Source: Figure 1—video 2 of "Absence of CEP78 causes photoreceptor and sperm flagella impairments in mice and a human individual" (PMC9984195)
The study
The authors made Cep78 knockout mice with CRISPR/Cas9 (exons 2–11 deleted) and examined their photoreceptors, testes and sperm. They also studied a man carrying a CEP78 mutation and cultured cells, to learn what CEP78 does in cilia, flagella and centrioles.

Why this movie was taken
It is part of the assessment of sperm from knockout males by computer-assisted sperm analysis (CASA), which measures concentration, motility and progressive motility. Sperm from a Cep78−/− male were collected from shredded cauda epididymis and kept in modified human tubal fluid with 10% fetal bovine serum at 37 °C for 7 min, then recorded on a Hamilton Thorne IVOS II system (company logo at lower left). A companion movie shows sperm from Cep78+/− males as the control. Single panel, greyscale, bright objects on a dark background; no fluorescent marker is described. Frame interval, duration and scale are not stated.

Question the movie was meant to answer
How many sperm are in the field, and how, if at all, do they move when Cep78 is absent?

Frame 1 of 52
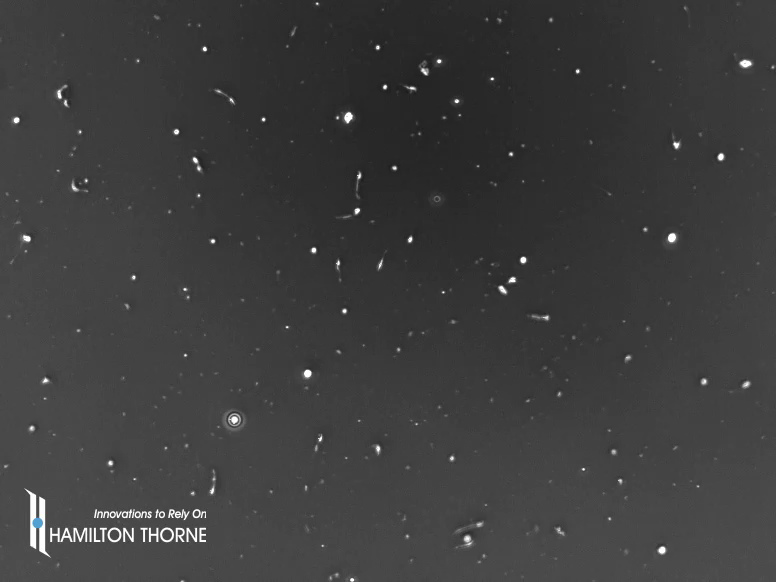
These are sperm released from the cauda epididymis, where a normal male stores mature, motile cells. A mouse sperm has a hooked head carrying condensed DNA, a midpiece packed with mitochondria, and a long flagellum. Dynein arms slide the doublet microtubules of its 9+2 axoneme, and the resulting bends drive the cell forward. The axoneme grows from the spermatid's distal centriole, so losing a centriolar protein such as CEP78 could impair the flagellum while it is being built. The recording tests how many sperm this knockout male delivers and whether their tails can beat after warming in medium.

The sample looks poor in sperm: only perhaps fifteen to twenty objects have a recognisable head-and-tail outline, against very roughly eighty in the heterozygous companion field. Most carry a stubby or bent tail, about two to three head-lengths long. Many heterozygous sperm, filmed in the same format, show thin tails more than ten head-lengths long, so poor contrast alone is unlikely to hide this much flagellum. Compact, tailless bodies outnumber the tailed cells and are probably a mixture of detached heads, shed immature germ cells, cytoplasmic droplets and tissue debris from shredding. These forms suggest defective flagellum assembly, although breakage is also possible, and a single frame cannot show motility.

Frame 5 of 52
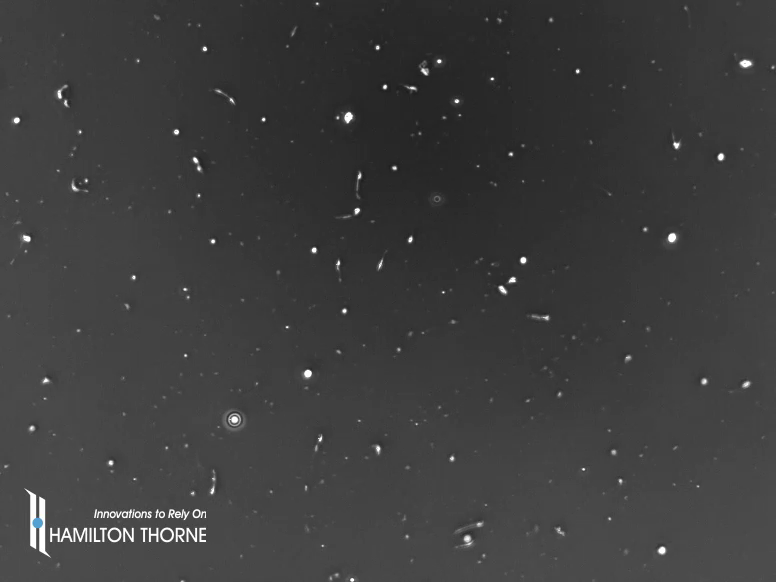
No sperm swims or visibly beats over these first frames. Every cell with a recognisable tail keeps its position, orientation and bend, including the curved cell with its short tail, the pair lying head to tail, and the cell with a thin trailing tail. The tailless bodies also stay where they were, so fluid flow is neither carrying cells along nor masking their movement.

A working axoneme would pass bends along the tail and swing the head, even in a sperm stuck to the glass. In the heterozygous companion movie, two sperm held by the head do exactly that: their midpieces swing by tens of degrees between successive frames, about one beat every two to three frames. If both movies share a frame interval, these few frames already cover about one beat, so the fixed tails point towards absent beating rather than simple adhesion. One beat is still a short test, and stillness cannot separate a misbuilt axoneme from dead or energy-depleted cells.

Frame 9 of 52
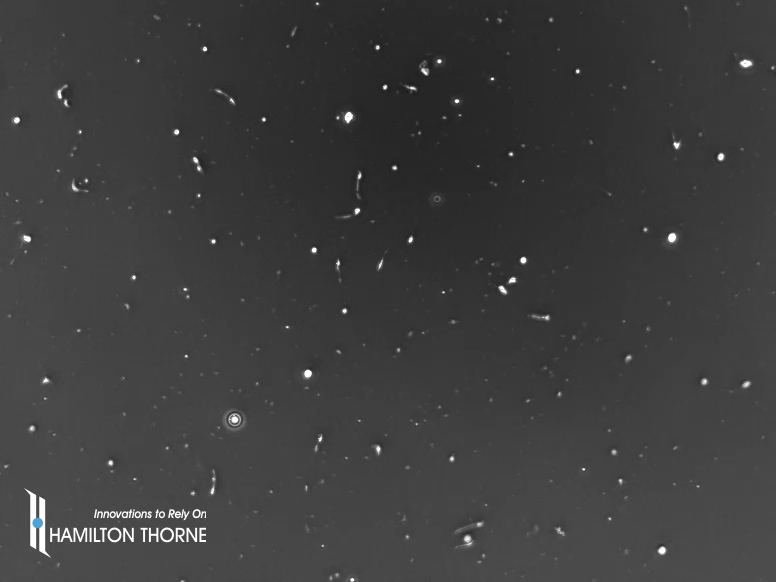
The sperm remain immotile: no cell advances, swings its head or passes a bend along its tail. The close pair, the two short-tailed cells near them and the curved cells elsewhere all keep the same posture, and the tailless bodies stay put too.

The heterozygous sperm provide the clock that the recording lacks. At their rhythm of one beat every two to three frames, a working flagellum would have beaten about three times by now, and their free swimmers typically cover about a head length every one or two frames. Published mouse sperm beat at roughly 6 to 9 Hz in bicarbonate medium [PMC4354980], so this stretch probably lasts about 0.3 to 0.5 s. The case for absent beating is therefore much stronger, though a slow or intermittent twitch could still be missed. The short tails are probably truly short, because many heterozygous sperm show long distal tails under comparable imaging; breakage during shredding remains possible.

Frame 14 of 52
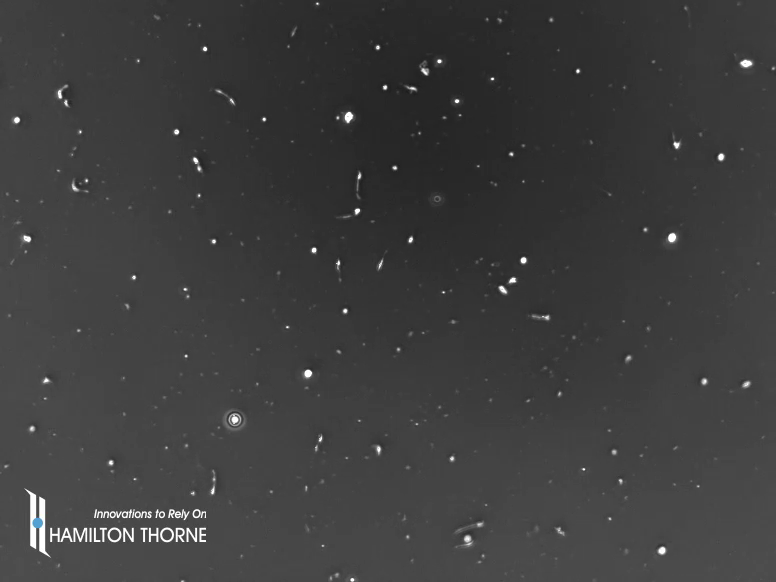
No sperm has started to move. Every recognisable tailed cell, including the close pair and the two short-tailed cells near it, holds its place and posture through frame 14, and no swimmer enters from outside the field. Any shared displacement is a tiny fraction of a head length.

The failure is shared by straight-tailed and curved cells alike, so it is not confined to one abnormal shape. That fits a defect common to the whole cohort, probably axonemes built wrongly in spermatids lacking CEP78, in which dynein cannot produce a travelling bend. The heterozygous sperm swim vigorously in their companion movie, so if the two samples were handled alike, the medium and warming do not stop sperm in general. Death or ATP loss specific to this sample would still look the same, and needs a viability test or tail ultrastructure to exclude.

At the heterozygous rhythm, about five beats should have passed by now, so only rare or very slow twitching could have escaped notice.

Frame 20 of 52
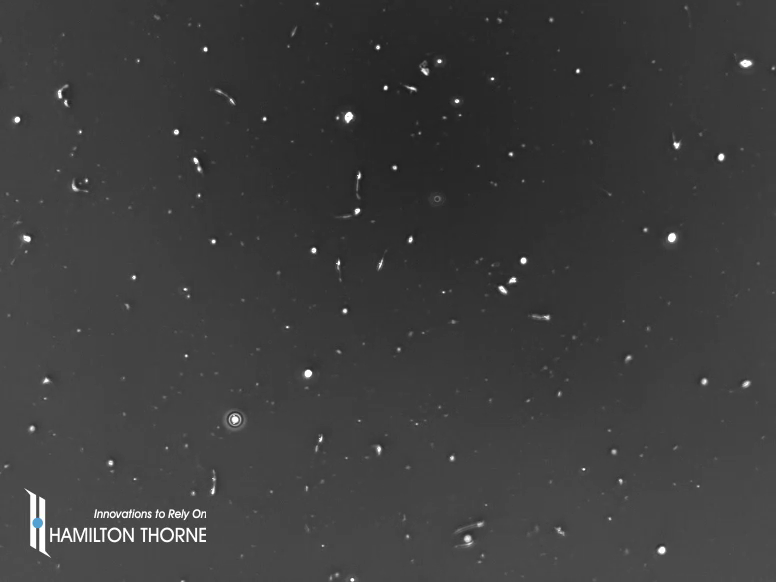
The sperm remain immotile through frame 20, with no head swinging, no tail bend travelling and no cell swimming. The close pair, the two short-tailed cells near it and the curved cells hold the same postures as before.

The particles around the tailed cells add a separate clue. A beating flagellum drags fluid with it and should stir loose debris nearby, even if its thin distal end were too faint to see. Many cell-sized bodies wander randomly by only a small fraction of a head length, as thermal motion would produce, and tailed cells shift equally little. These bodies are therefore probably loose in the medium rather than glued to the glass, and nothing visibly stirs them. This argues against both a hidden beating tail and simple adhesion.

At the rhythm of heterozygous sperm, about seven beats should have passed, so ordinary beating is very unlikely in these cells. Whether the axonemes are misbuilt, probably the case without CEP78, or the cells are dead or short of ATP remains unresolved.

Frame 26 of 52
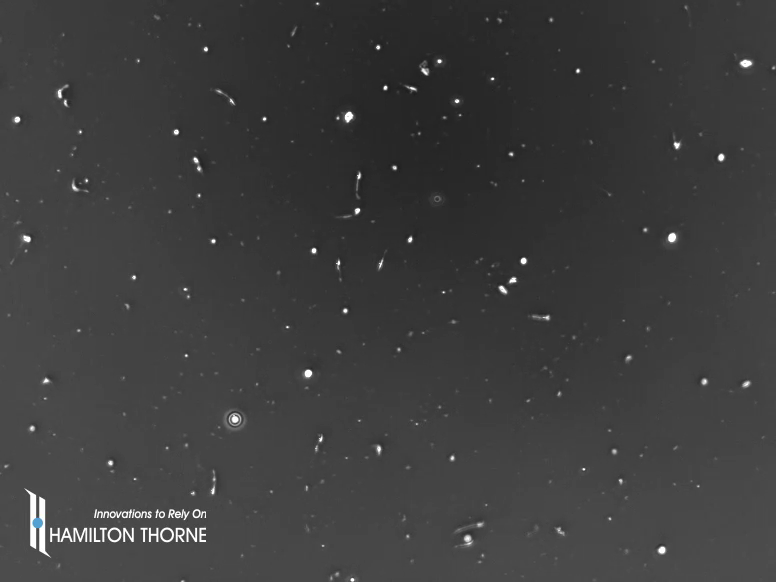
The sperm still generate no movement halfway through the recording. Every tailed cell keeps its place and posture, including the close pair, the two short-tailed cells near it and the curved cells farther away, so CASA would probably score this field as having no motile or progressive cells.

The bent cells hold their curvature without relaxing or reversing it. A live axoneme alternates dynein activity between opposite sides of the doublet ring, so each bend gives way to its opposite, as it does every few frames in the heterozygous sperm. A fixed bend could be built into a misassembled flagellum, or reflect dyneins locked in rigor after ATP runs out. The variety of bends, alongside stubby tails, leans towards abnormal construction in spermatids lacking CEP78, but does not prove it.

About nine or ten heterozygous beat periods fit into the frames so far, leaving only very slow or rare twitches untested.

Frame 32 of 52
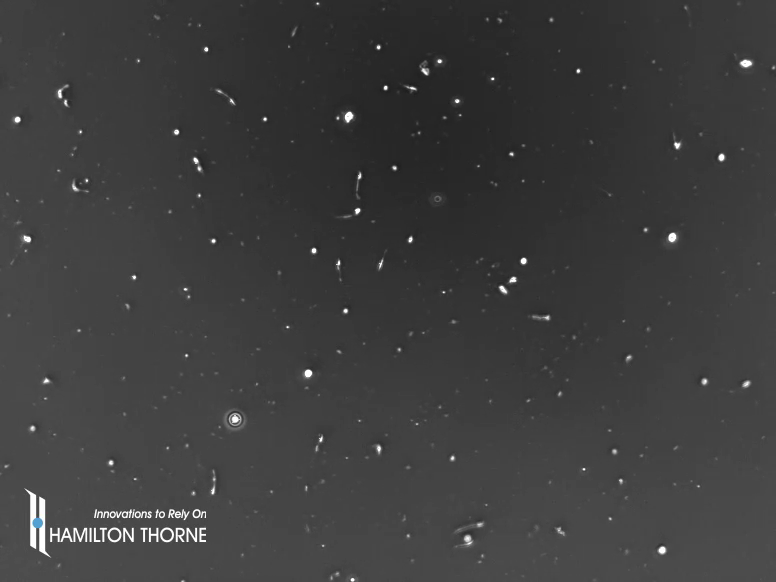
The sperm remain immotile through frame 32: none advances, swings its head or changes the bend of its tail, and nothing beside them is visibly stirred. About twelve heterozygous beat periods have now passed, so the extra frames mainly strengthen an already strong case against regular beating.

Finding immotile sperm in the cauda is not contradictory. In mammals generally, testicular fluid flow and smooth-muscle contraction carry sperm through the epididymis, so even cells with useless flagella can arrive there. Motility matters later, when sperm must pass the uterotubal junction and penetrate the egg's coats, and cells like these would probably fail at those steps. The sparse sperm, compared with the crowded heterozygous field, suggest that fewer spermatids complete development or are released without CEP78, although dilution and recovery from the shredded tissue also affect the count. Death or ATP loss is still not excluded.

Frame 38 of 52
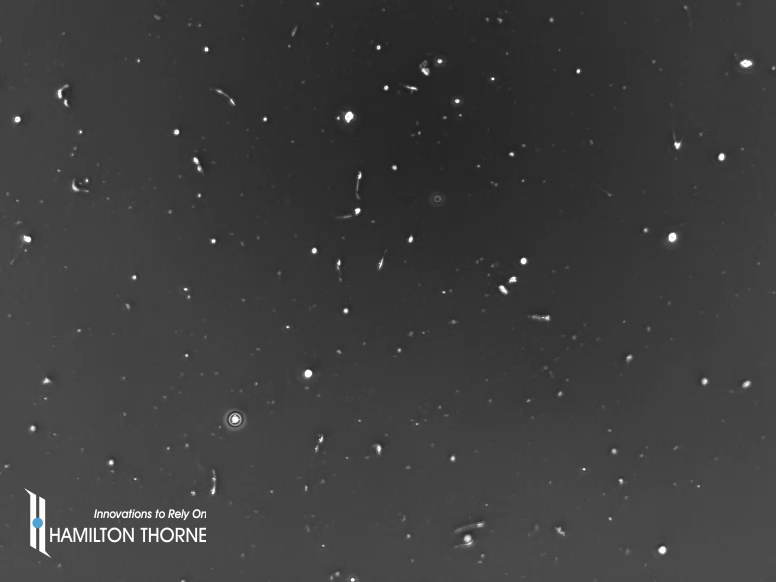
The sperm remain immotile through frame 38. The close pair keep the same tail bends, the two short-tailed cells near them keep their heading, and neighbouring bodies show only slight passive jitter. About fourteen heterozygous beat periods have passed.

The completeness of the failure hints at its depth. In other mutants, losing inner dynein arms can leave movement severely reduced, as in Dnah3-knockout mice [PMC11540302], whereas the few cauda sperm of mice lacking the central-pair protein SPAG17 are abnormally shaped and immotile [PMC5979577]. Here no tailed cell shows even a feeble twitch, which fits a gross structural fault better than a mild loss of power. In spermatids lacking CEP78, a faulty centriole could probably provide a poor template for the doublets, disrupting the axoneme from its base. That remains a guess: light microscopy cannot resolve the axoneme, dynein loss can also be severe, and dead or ATP-depleted sperm would be equally still.

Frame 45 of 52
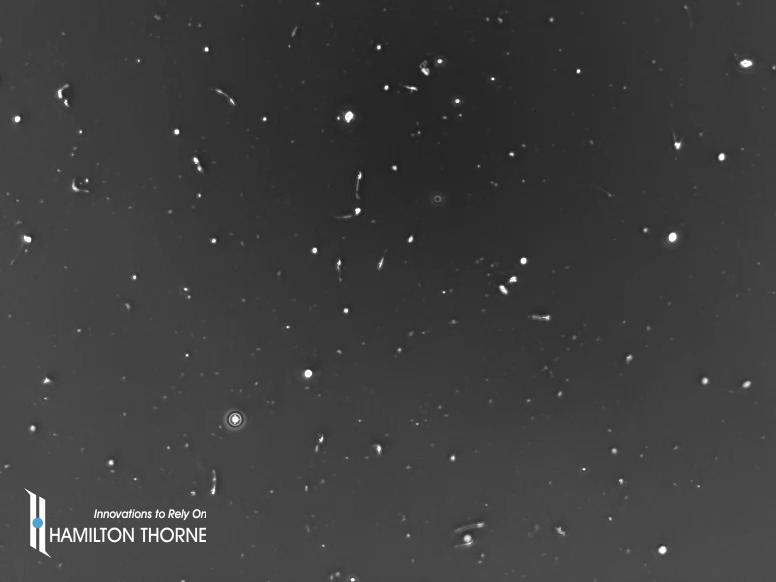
The sperm still do not swim or beat through frame 45. The close pair, the two short-tailed cells near them, the curved cells and the straight short-tailed cell beside the compact bodies all keep their tail shapes and their places relative to one another, and no swimmer enters the field. About seventeen heterozygous beat periods have passed, so regular beating is effectively excluded in these cells.

The limit is now cell number more than time. With only fifteen to twenty recognisable sperm, seeing none move still allows a motile minority of up to roughly 15–20% in the whole sample, so CASA needs several fields and males. The many tailless bodies could also inflate an automated count if they are scored as immotile sperm. Axonemes misbuilt without CEP78 remain the probable cause, with death or ATP loss unexcluded.

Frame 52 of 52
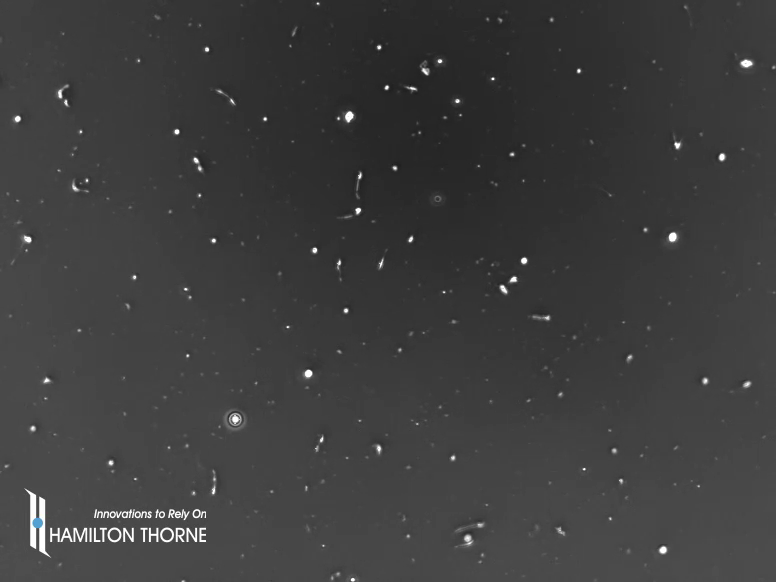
The sperm end the recording as they began it, immotile: through frame 52 no tail passes a bend, no head swings and no cell swims. Clearly visible tails change direction by only about one degree or less from frame to frame, against about thirty degrees in heterozygous sperm held by the head. The remaining motion is a shared drift of less than a tenth of a head length plus slight random jitter, both passive. The recording spans about twenty heterozygous beat periods, probably two to three seconds at published mouse beat frequencies [PMC4354980].

For this Cep78−/− male, the field holds about fifteen to twenty recognisable sperm, most short-tailed or bent, and none visibly motile. Few sperm, abnormal form and absent motility together suggest that CEP78 is needed while spermatids build their flagella, probably through the centriole that templates the axoneme. Such a male would probably be infertile by natural mating. The crowded, long-tailed and swimming heterozygous sample makes a general fault of medium or handling unlikely. The movie shows the outcome, not the mechanism: viability staining would test for cell death, and electron microscopy for disorganised microtubules.

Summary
A mouse sperm swims when dynein slides the doublet microtubules of its axoneme, sending bends down the flagellum. In the spermatid, that axoneme grows from a centriole, so loss of a centriolar protein such as CEP78 could spoil the tail before the sperm leaves the testis.

At frame 1, the cauda sample from this Cep78−/− male contains only about fifteen to twenty recognisable sperm, most with short or bent tails, among more numerous compact bodies. Heterozygous sperm in the companion movie beat about once every two to three frames, so by frame 9 normal sperm would have beaten about three times, but these have not moved. At frames 26 and 38, the close pair, the two short-tailed cells near it and the curved cells hold the same postures. By frame 52, about twenty heterozygous beat periods and probably two to three seconds, no tail has beaten and no cell has swum; only a tiny shared drift and random jitter remain, both passive. Misbuilt axonemes are the probable cause, but cell death or ATP loss in this sample would look the same.

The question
The field holds roughly fifteen to twenty recognisable sperm, and none moves actively. Frame 1 supports the estimate, and comparing frames 1, 9, 26, 38 and 52 shows unchanged tail shapes and no swimming. The heterozygous field holds very roughly eighty tailed sperm, many with long tails and many swimming.

The movie answers the motility question clearly for these cells, although a rare twitch could be missed. It answers the number question only partly, because detached heads cannot be separated from round cells or debris, and dilution and chamber volume are unknown. The heterozygous movie argues against a general fault of medium or handling, provided the samples were treated alike. Attributing the defect firmly to CEP78 loss still needs more fields, more males and preferably rescue.

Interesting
1. Compact bodies outnumber tailed sperm here, whereas tailed sperm predominate in the heterozygous field. They could be immature germ cells shed from a failing seminiferous epithelium, detached heads, cytoplasmic droplets or shredded tissue. Mice whose male germ cells lack the centriolar protein CEP164 have abnormal round cells and few sperm in the epididymis [PMC13554106], which makes shed germ cells plausible. The excess is clear; identity is uncertain. DNA and acrosome staining, alongside testis and epididymis sections, would distinguish them.

2. Bends differ between cells but stay fixed within each cell. They could be built into misassembled flagella, or reflect dyneins in rigor without ATP. I am confident of the fixed shapes, not the cause. Demembranating the sperm and adding ATP would help: recovered beating would point to energy or signalling failure, while continued stillness would favour a structural fault, which electron microscopy could check.

3. A few faint threads lack an obvious head, and some compact bodies lack a tail. Weak head-tail coupling, which depends on the centriolar region, could produce both; so could shredding or poor focus. My confidence is low. Gentle swim-out without shredding, with tubulin and DNA staining, would test whether the separation exists in intact tissue.

